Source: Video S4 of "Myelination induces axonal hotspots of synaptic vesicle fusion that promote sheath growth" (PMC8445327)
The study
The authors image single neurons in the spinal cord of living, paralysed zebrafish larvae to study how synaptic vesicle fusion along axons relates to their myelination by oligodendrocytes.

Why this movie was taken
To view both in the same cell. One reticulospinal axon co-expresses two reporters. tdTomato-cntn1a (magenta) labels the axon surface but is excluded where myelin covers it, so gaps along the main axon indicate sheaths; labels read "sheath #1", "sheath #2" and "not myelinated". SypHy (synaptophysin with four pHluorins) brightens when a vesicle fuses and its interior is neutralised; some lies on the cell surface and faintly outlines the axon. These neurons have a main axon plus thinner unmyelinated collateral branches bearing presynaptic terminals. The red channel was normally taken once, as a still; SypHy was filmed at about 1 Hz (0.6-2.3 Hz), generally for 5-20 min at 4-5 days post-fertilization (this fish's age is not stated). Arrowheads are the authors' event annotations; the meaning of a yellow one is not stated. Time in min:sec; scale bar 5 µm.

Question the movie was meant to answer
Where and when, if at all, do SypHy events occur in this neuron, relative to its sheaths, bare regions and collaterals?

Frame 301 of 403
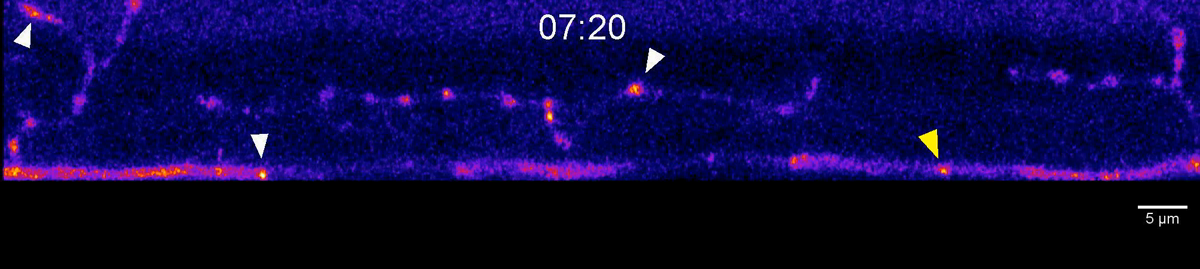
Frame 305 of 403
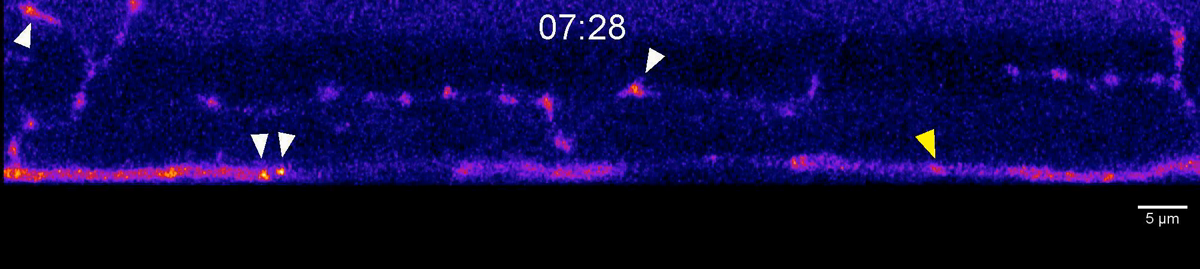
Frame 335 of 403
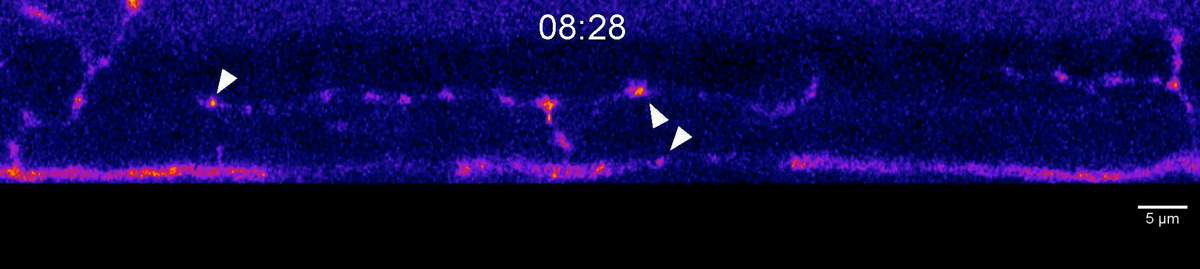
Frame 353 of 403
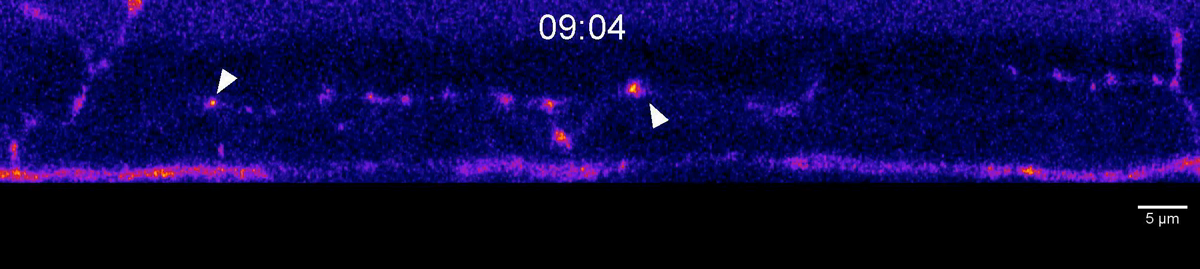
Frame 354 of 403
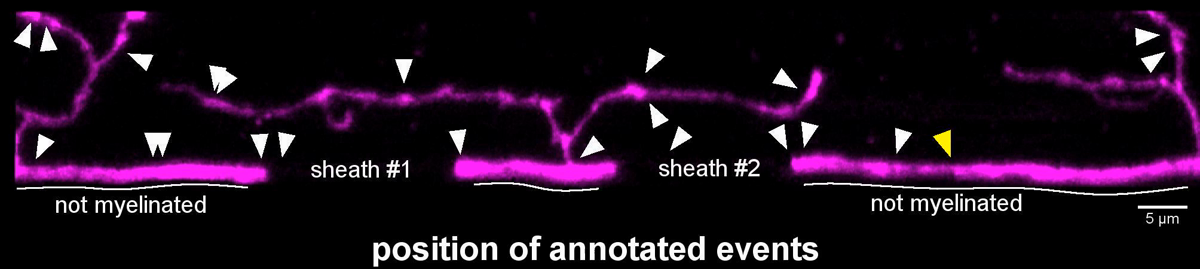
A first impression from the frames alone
A short, thin SypHy-bearing protrusion seems to emerge from bare axon near an active heminode. Seen: a narrow spike roughly 1.5-2 µm long stands off the axon at about 7:04-7:24 and again at 8:04-8:44. It is not evident in early SypHy frames or the tdTomato still, and the notes do not mention it. A compact spot lies on the axon near its base at 8:44. Inference: it may be an axonal filopodium or nascent collateral supplied with vesicle membrane by shaft fusion, growing near a heminode that became active from about 6:28. Shaft fusion would then serve branching as well as myelination. Alternatives are a neighbouring fine process moving into focus or noise.

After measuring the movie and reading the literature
Thin spike grows from a zebrafish axon shaft
In one nine-minute film a thin spike about 2 micrometres long emerges from a bare stretch of a nerve fibre, before the neighbouring myelin edge becomes clearly active, and thin shaft processes also change length in two of five other films, so it looks like an ordinary axonal filopodium with an untested cause.

What could not be tested comes first: there is no z-stack, no simultaneous membrane marker, no chance rate for nearby events, and no film long enough to show whether a spike becomes a collateral. Cause is therefore untested.

The spike itself is real. It stands on bare axon 4.2 µm outside sheath #1 and is above threshold in all 94 frames from 5:58 to the end. In the late median it reads 161 against an SD of 4.7 elsewhere on this stretch. About 1.2 µm appears within roughly 20 s; the half-maximum tip then advances another 0.6 µm. It is one continuous structure. It is not wholly new: a half-micrometre knob occupied the same spot in the first 100 s and sank back.

The best reading is an axonal filopodium outlined by surface SypHy. Its base stays nearly fixed, its tip advances, and no matching focus step is seen elsewhere. Because z sampling was sparse and onset quick, a process tilting into view stays possible.

The mechanistic proposal is not supported. Sustained heminode brightening begins at 7:00, after emergence, although isolated bright frames occur earlier. Bright frames do occur at the base before emergence, at 2:24-3:26 and 4:10-4:18, but the main spot moved, and the paper sets displaced puncta aside as possible trafficking.

Among five other movies, two show a thin shaft process changing length. In mmc2 a punctum flashes on a small bump at frame 191, then a process extends to almost 10 µm and shrinks. That is suggestive, yet the signal was already rising and the spot also shifted. In mmc3, by file order the botulinum-toxin neuron, a spur present from the start lengthens near frame 201. If that identity is right, lengthening can occur with fusion largely blocked; the jump is abrupt, focus was not checked there, some toxin-resistant events remain, and initiation is not tested. A stub in mmc6 hardly changes.

Searched text and Figures 1, 2, 4 and S1 do not discuss shaft protrusions; Figure S2 was not viewed. The nearest opened paper shows stimulated boutons forming filopodia that persist in reduced number under tetanus toxin, and fly axon arbors grow without vesicle release. What is left is one clear example, with partial repeats, on a shaft being myelinated. The useful test is to score spike births against static SypHy events within 1 µm, in control and toxin-expressing axons, against random positions, with z-stacks and a membrane marker.

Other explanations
Identity: 1) a process of the same axon tilting or drifting into a sampled plane, about 14%. For: z steps 1-5 µm, quick onset, right-hand collateral signal falls from about frame 285. Against: no matching step at frame 258; half-maximum tip advances for 2-3 min.
2) A neighbouring labelled process, about 5%. Against: it joins the axon edge, no other cell evident.
3) Noise or display artefact, under 1%: 94 of 94 frames above threshold.
Cause (separate question): 4) heminode fusion drives it, about 5%. Against: sustained activity follows emergence by about a minute; isolated earlier frames exist.
5) A local SypHy event seeds it, about 10%. For: bright base frames 153-184 and 206-210, 1.6-3.5 min earlier; mmc2 punctum on a small bump jumps from 151 ± 22 to 532 at frame 191 before the process is seen. That is 2 of 2 appearances with some earlier SypHy brightening. Against: in both the spot shifts position, and the paper treats displaced events as possible trafficking; the mmc2 signal was already rising at frames 188-190; no chance rate was computed; mmc3 cannot test initiation because its spur was already there.

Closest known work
PMC13715708 (opened in part), nearest: presynaptic filopodia form at stimulated boutons in cultured hippocampal neurons, imaged with membrane GFP and a synaptophysin pH reporter; with tetanus toxin they persist but are fewer and shorter. Same: axonal filopodia alongside a fusion reporter. Left as new here: one instance on the bare shaft of a partly myelinated axon in a living larva.
PMC5869020 (opened in part): fly motor axon filopodia extend and retract, and arbor growth does not need vesicle release; no myelin, no fusion reporter.
PMC7427632 (review, opened in part): SNARE exocytosis and axon branching; it lists Winkle et al. 2014 on local exocytosis during branching, not opened.
PMC8899016 (not opened, abstract): collaterals arise from axonal filopodia.
PMC11150666, PMC4906267 (not opened): vesicle release and zebrafish myelination.

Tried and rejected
Rejected: noise; duplicated or spliced frames; heminode activity as trigger, because sustained activity comes later; no earlier trace at the site, because a knob was there. Weakened, not excluded: focus change.
Caveats: a check proxy boxes are partly contaminated by arrowheads (frames 180-210, 290-315). The sustained-onset detector returned frame 93, catching the early knob; onset is taken from the last sub-threshold frame. Fixed-threshold length partly reflects brightening. mmc3 length is noisy, its scale bar was not found, and its identity as the BoNT-B axon is inferred from file order. An mmc2 ridge measure crashed and was replaced in a check.

